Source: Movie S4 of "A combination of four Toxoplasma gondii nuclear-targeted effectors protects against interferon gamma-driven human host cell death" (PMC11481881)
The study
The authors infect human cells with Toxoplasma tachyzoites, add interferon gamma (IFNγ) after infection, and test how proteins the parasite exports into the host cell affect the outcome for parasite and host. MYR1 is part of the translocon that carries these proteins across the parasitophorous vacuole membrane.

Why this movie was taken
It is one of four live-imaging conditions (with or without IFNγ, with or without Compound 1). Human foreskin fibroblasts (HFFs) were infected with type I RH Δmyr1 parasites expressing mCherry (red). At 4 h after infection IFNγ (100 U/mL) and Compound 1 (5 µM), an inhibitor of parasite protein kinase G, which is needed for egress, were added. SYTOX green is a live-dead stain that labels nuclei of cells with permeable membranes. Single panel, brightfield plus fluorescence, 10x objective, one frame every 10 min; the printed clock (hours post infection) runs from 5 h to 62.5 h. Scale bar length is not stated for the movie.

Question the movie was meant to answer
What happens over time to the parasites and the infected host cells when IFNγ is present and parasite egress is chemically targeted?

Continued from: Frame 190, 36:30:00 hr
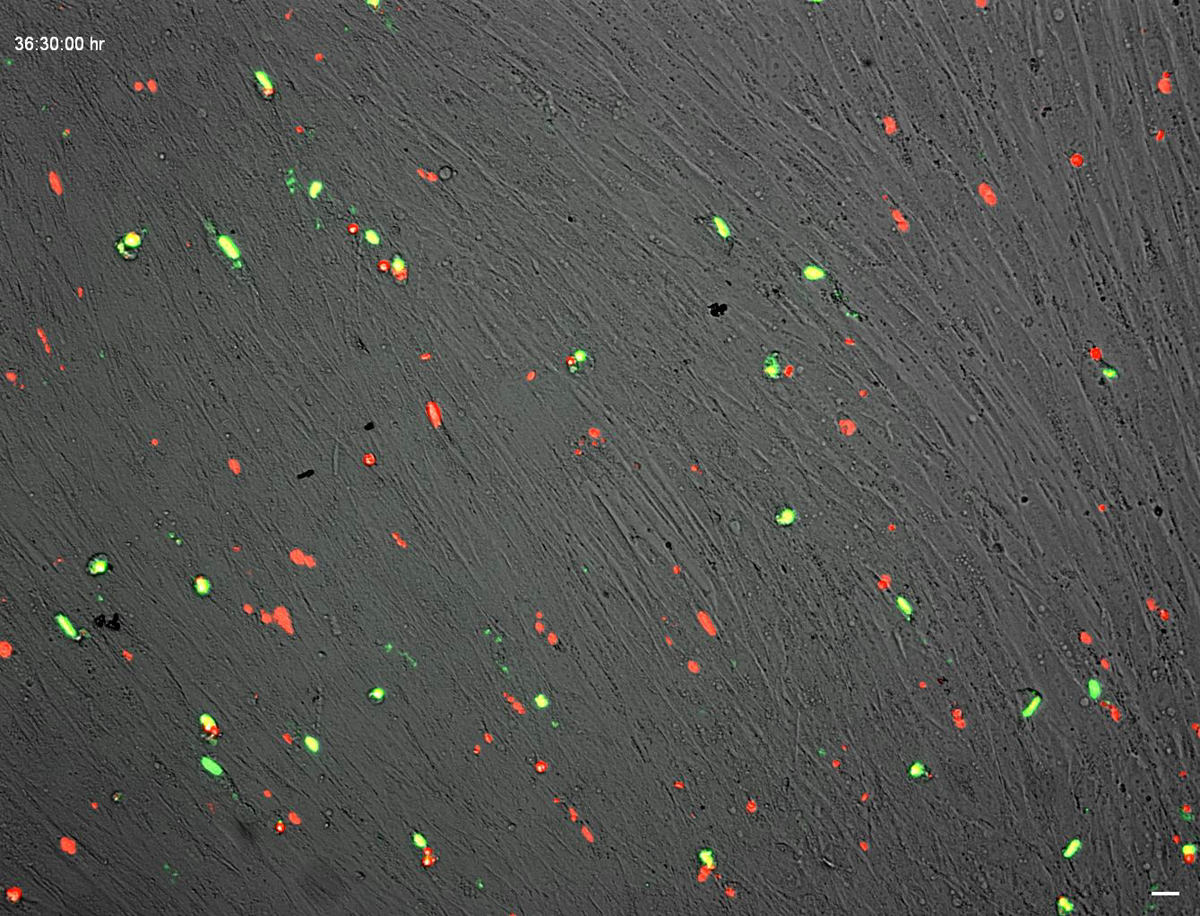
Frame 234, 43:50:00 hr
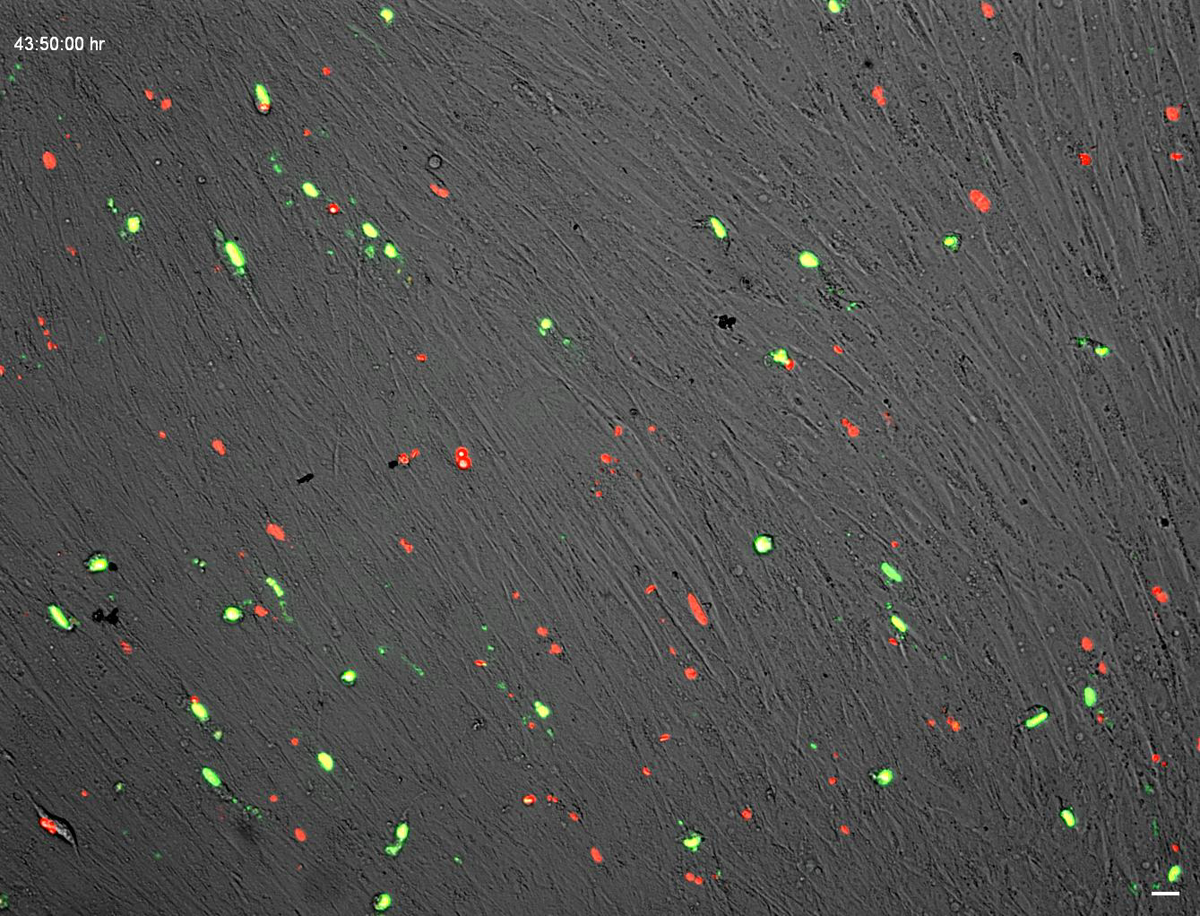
Host death has slowed: only about three more nuclei clearly admit SYTOX in just over seven hours, versus about ten in the previous interval. The most susceptible infected fibroblasts have probably been used up, or the IFNγ response is waning.

The dying hosts still take different routes. Right of centre, a spread host admits SYTOX at 37:20, and its two joined parasite bodies lose all mCherry by 37:40 without scattering. A host beside the large lobed vacuole at the lower left also leaks while spread, from 38:20; that vacuole shrinks by 39:50 and is gone by 43:50. In the upper right, an infected host instead pulls in by 37:10, rounds, leaks by 38:30 and has lost most of its mCherry by 40:50. No wave of new vacuoles appears nearby, so parasites probably perish as, or after, their host's membrane fails rather than reinvade.

At the lower left another infected host collapses between 42:20 and 42:40 into a shrunken spindle and still excludes SYTOX at 43:50, so contraction can outlast the usual delay to leakage. Left of centre, two parasite bodies have become round and refractile, but no contracted host surrounds them, so the parasites or their vacuoles are probably changing first. Some larger vacuoles persist in intact hosts.

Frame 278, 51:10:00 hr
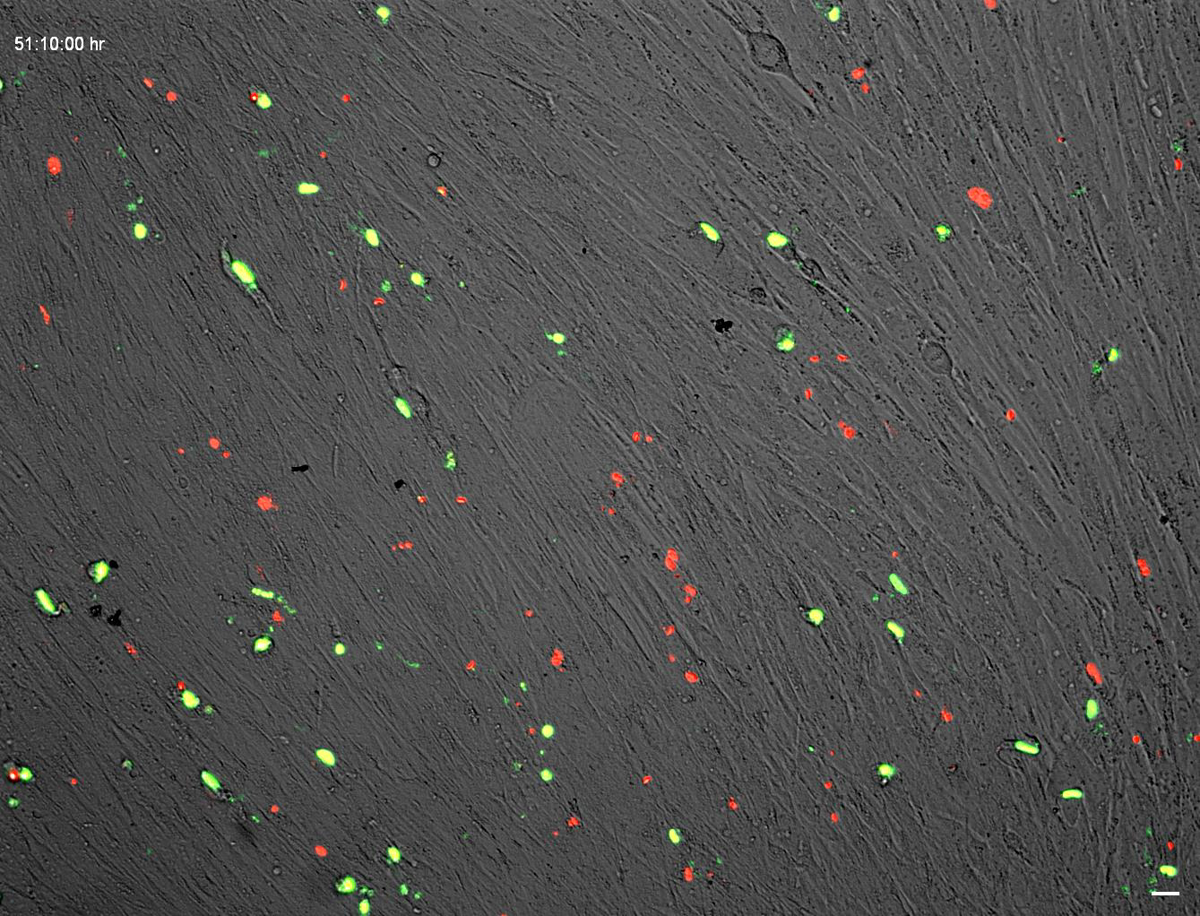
Host death stays slow, with about three more hosts becoming SYTOX-positive in just over seven hours, and in one the parasites fail before the host does. Left of centre, the two round parasite bodies start shedding diffuse mCherry at 44:50. By 45:30 it fills a large bulge of the host and faintly its nucleus, so a vacuole and at least one parasite inside have leaked while the host still holds its contents. Ten minutes later the diffuse mCherry is gone and SYTOX is entering the nucleus. The remaining bodies admit SYTOX by 46:50, and only SYTOX-stained remnants are left by 48:50. In mouse cells, IFNγ-driven vacuole rupture likewise kills the parasite and then the host about an hour later [PMC2629126]; human fibroblasts may use another mechanism.

The shrunken lower-left host takes the other route, leaking at 45:00, over two hours after it collapsed, with its parasites still bright.

The large elongated central vacuole rounds up after 48:20, then separates between 49:30 and 49:50 into a compact body and a short string of smaller ones, without a SYTOX-positive host nucleus. Splitting inside a living host is likely; limited release is possible, but no wide dispersal follows.

Several fibroblasts without visible mCherry round up smoothly and exclude SYTOX. Those seen at 45:00 and 48:40 are no longer round at the next time point, so they are probably dividing rather than dying. The surrounding sheet thus still appears viable.

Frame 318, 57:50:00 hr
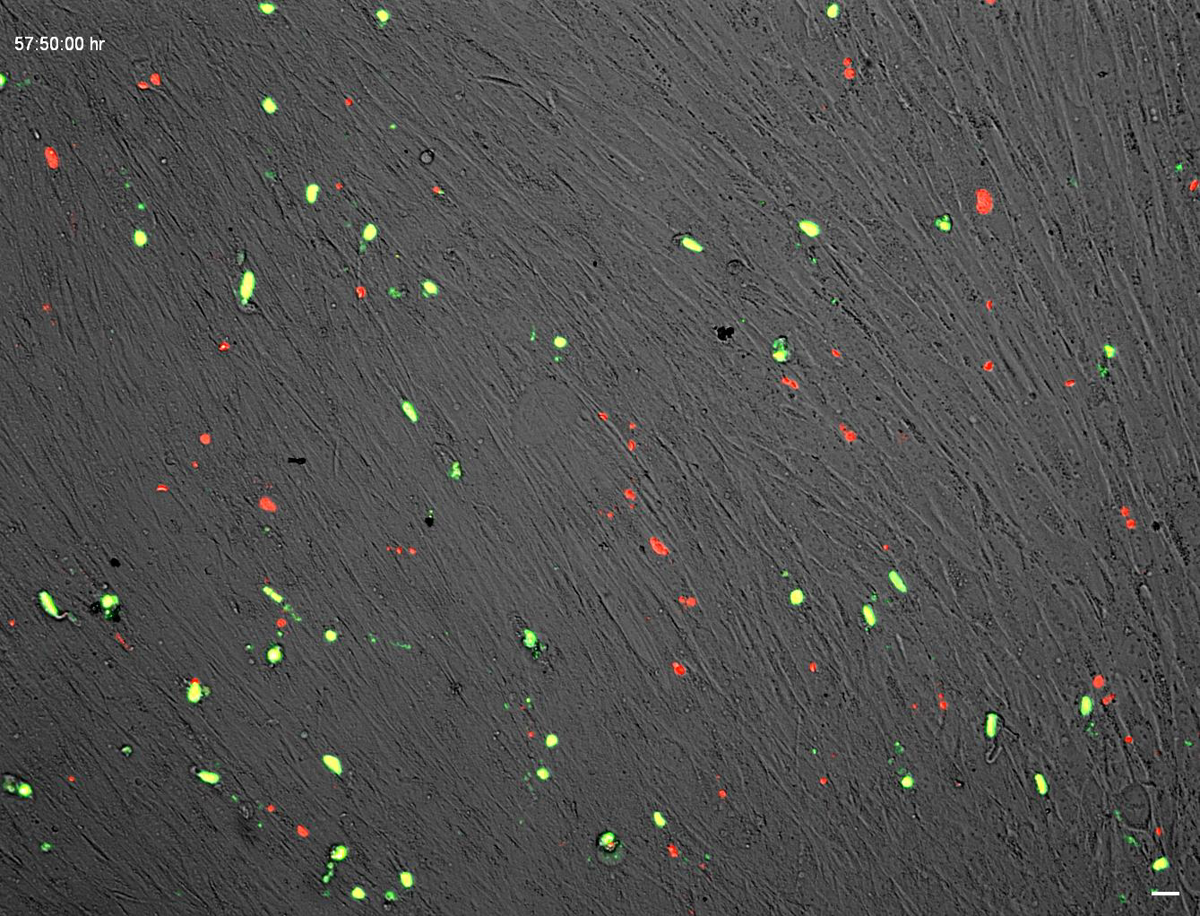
Host killing has nearly stopped, with only two clear new SYTOX-positive hosts in almost seven hours, and they follow the two routes seen before. At the lower centre, an infected fibroblast breaks into blebs at 54:20, rounds by 54:50 and still excludes SYTOX at 56:40, then is stained by 56:50 and balloons by 57:10, a delay of about two and a half hours. Slightly above it, the host of a bright pair of parasite bodies leaks without first rounding, faintly from 55:50. Its parasites become round and refractile as it leaks, then lose mCherry one at a time, the first by 56:20 and the other by 57:30, without nearby dispersal, so they probably died soon after their host.

Other vacuoles persist in intact hosts, including the largest at the upper right. The main part of the central vacuole stays compact, which argues against its disruption.

Smooth, rounded fibroblasts without mCherry again appear transiently, one as an adjacent pair at 54:30, suggesting division. Living fibroblasts probably also push dead nuclei about: one elongated nucleus rotates and drifts among its neighbours.

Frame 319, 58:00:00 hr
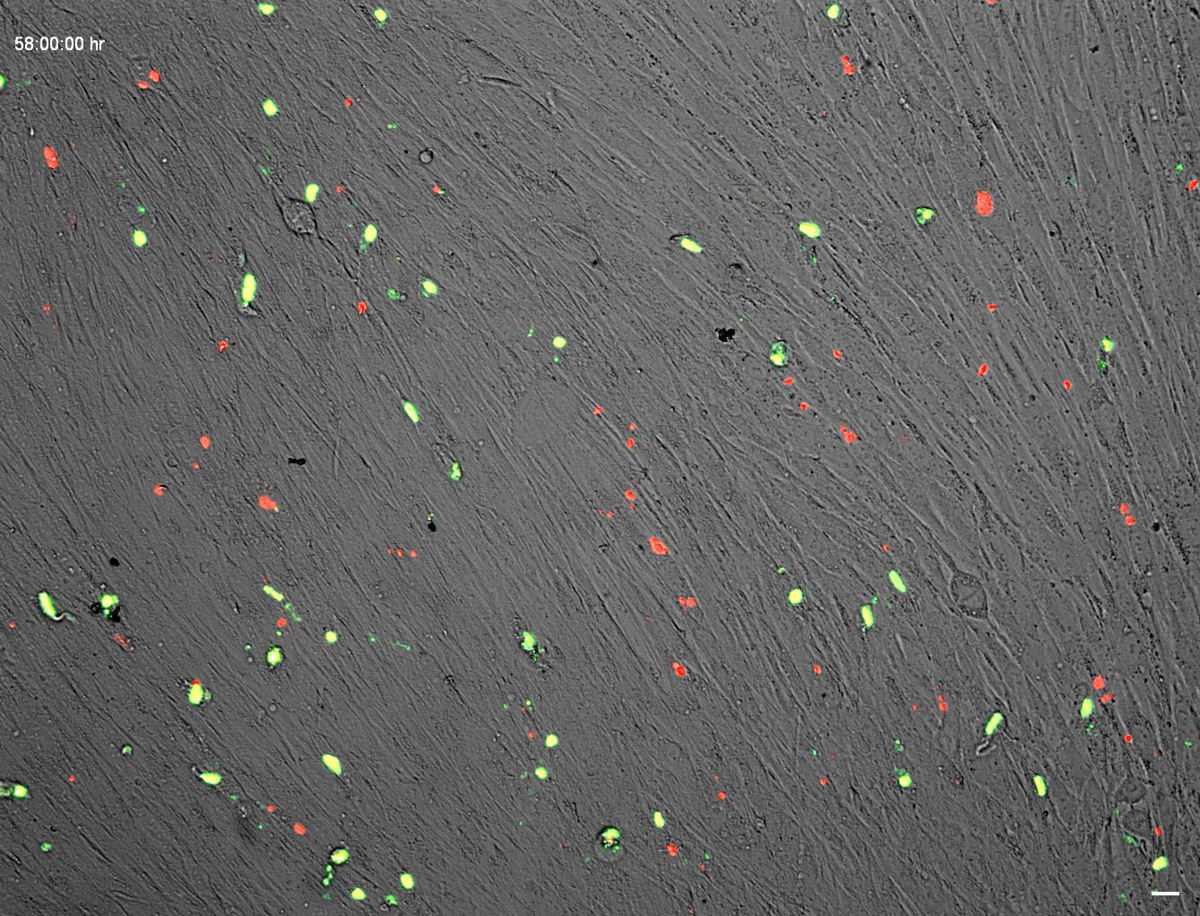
Two fibroblasts without visible mCherry have rounded up within these ten minutes, while no further host has clearly become SYTOX-positive. One, beside a dead nucleus at the upper left, and another, near a pair of dead nuclei at the lower right, pull into plump, angular bodies with tapered ends and exclude the dye. Each carries a thin straight bar across its cleared centre, resembling a metaphase plate, so both are probably in mitosis rather than in pre-lytic collapse.

Right of centre, two parasite bodies that touched ten minutes ago lie apart again, as they did at 57:30. They are therefore separate bodies, one sliding back and forth along the fibroblast axis, rather than a vacuole that has just split. A short reversible shift is probably passive and is no evidence of egress.

In the host at the lower centre that had already leaked, only a little mCherry remains beside the stained nucleus and SYTOX specks lie in its bleb, with no convincing change in these ten minutes. Most other vacuoles persist in place.

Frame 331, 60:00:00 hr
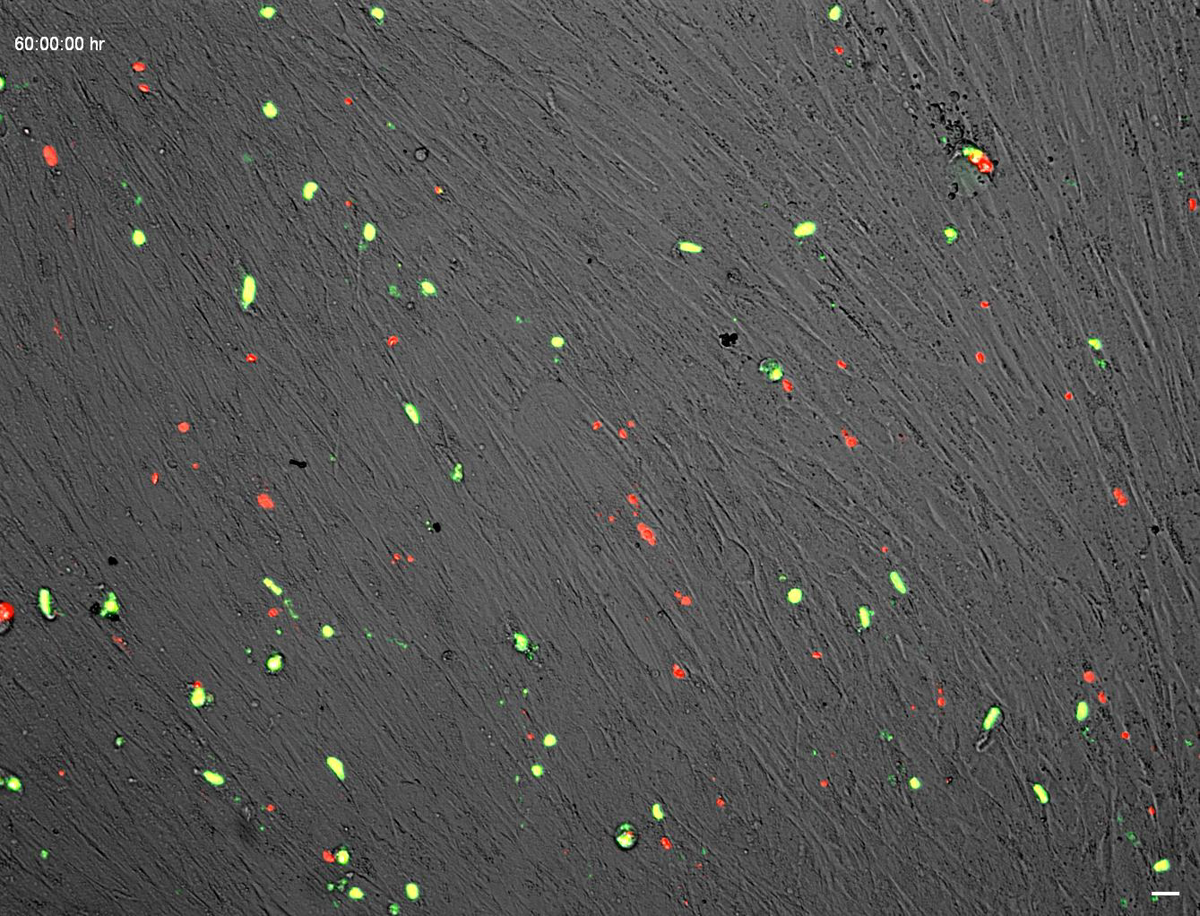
The infected fibroblast carrying the largest vacuole, at the upper right, has abruptly failed after days of hosting parasite growth. It is still spread at 58:20, but by 58:30 it has contracted into a dark, beaded strand of blebs and retraction remnants, with its vacuole squeezed into a compact clump. It stays collapsed for about an hour, shows a trace of SYTOX at 59:40, and by 60:00 has a bright nucleus beside a faintly stained, swollen bleb. The abrupt contraction and late ballooning suggest secondary lysis, though the pathway remains unidentified. Its parasites stay together, as expected if Compound 1 blocks egress.

A second infected host at the left edge blebs from 58:10, has collapsed by 58:40 and still excludes SYTOX at 60:00. Susceptible hosts therefore remain, including ones with large vacuoles.

Both mCherry-negative fibroblasts that rounded at 58:00 complete mitosis: each is a pair of adjoining daughter cells at 58:30, and these have respread by 58:50 without SYTOX uptake. Most other vacuoles persist, with no wave of new infection.

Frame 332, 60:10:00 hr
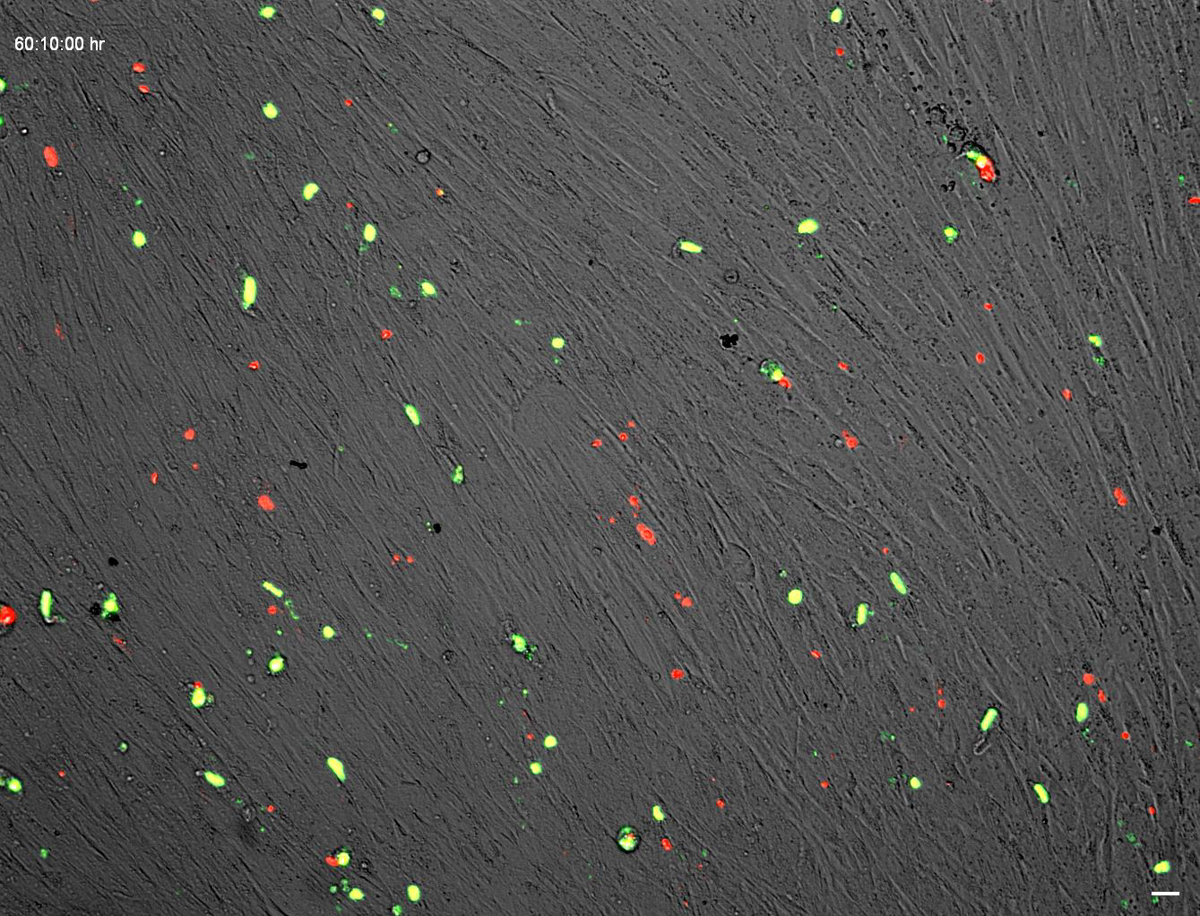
The ruptured host at the upper right is now losing the contents of the large bleb that ballooned as it lysed. The sphere's faint SYTOX stain, clear ten minutes ago, has mostly gone, leaving a few stained specks, while a thin arc of its edge can still be made out. Its contents have probably leaked away through the membrane, which fits late lytic breakdown but does not identify the death pathway. The parasites stay packed against the stained nucleus and keep bright mCherry, so here the host's membrane has failed before any visible loss of mCherry from its parasites, and they have not dispersed.

The collapsed host at the left edge still excludes SYTOX about 90 minutes after contracting, and no other host has clearly begun to leak. Several small vacuoles left of centre shift slightly along the fibroblast axis, some in opposite directions, so living hosts are probably carrying them. One parasite body also now lies closer to the old swollen dead cell near the centre, a move too short to indicate egress.

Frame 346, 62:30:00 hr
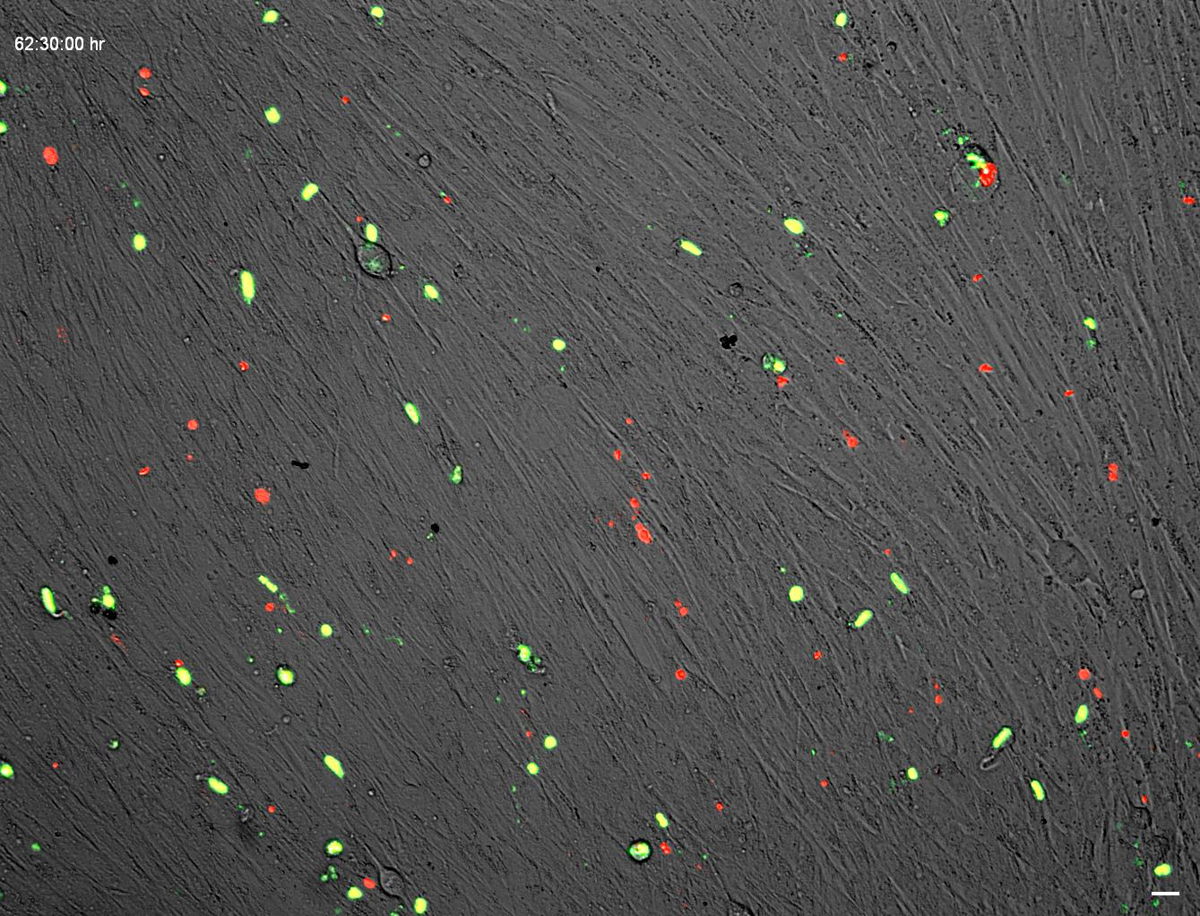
In these last hours the fibroblast sheet keeps renewing itself, and no further host clearly becomes SYTOX-positive. One mCherry-negative fibroblast at the lower right rounds up by 61:00 and has respread by 62:10 without taking up dye, again fitting mitosis. Others are round or contracted at the end: a right-hand cell is probably dividing, and so is one beside an upper-left dead nucleus. The faint SYTOX specks on that cell were already there before it rounded, so they are probably debris from dead neighbours rather than leakage.

The collapsed left-edge host shows no stained nucleus through 61:40, about three hours after contracting, then slides out of the field, so its outcome is unknown. In the upper-right dead host, SYTOX-stained material becomes more fragmented and a rounded membrane outline surrounds it, while parasites stay clumped and keep mCherry for over two hours.

Near the bottom, one parasite body shifts away from a dead nucleus toward a contracting cell, probably carried rather than egressing. Overall, about half as many mCherry bodies remain as at 5:00, most of them small, among scattered dead hosts, with no visible wave of reinvasion. The host deaths seen here therefore do not appear to require active egress.

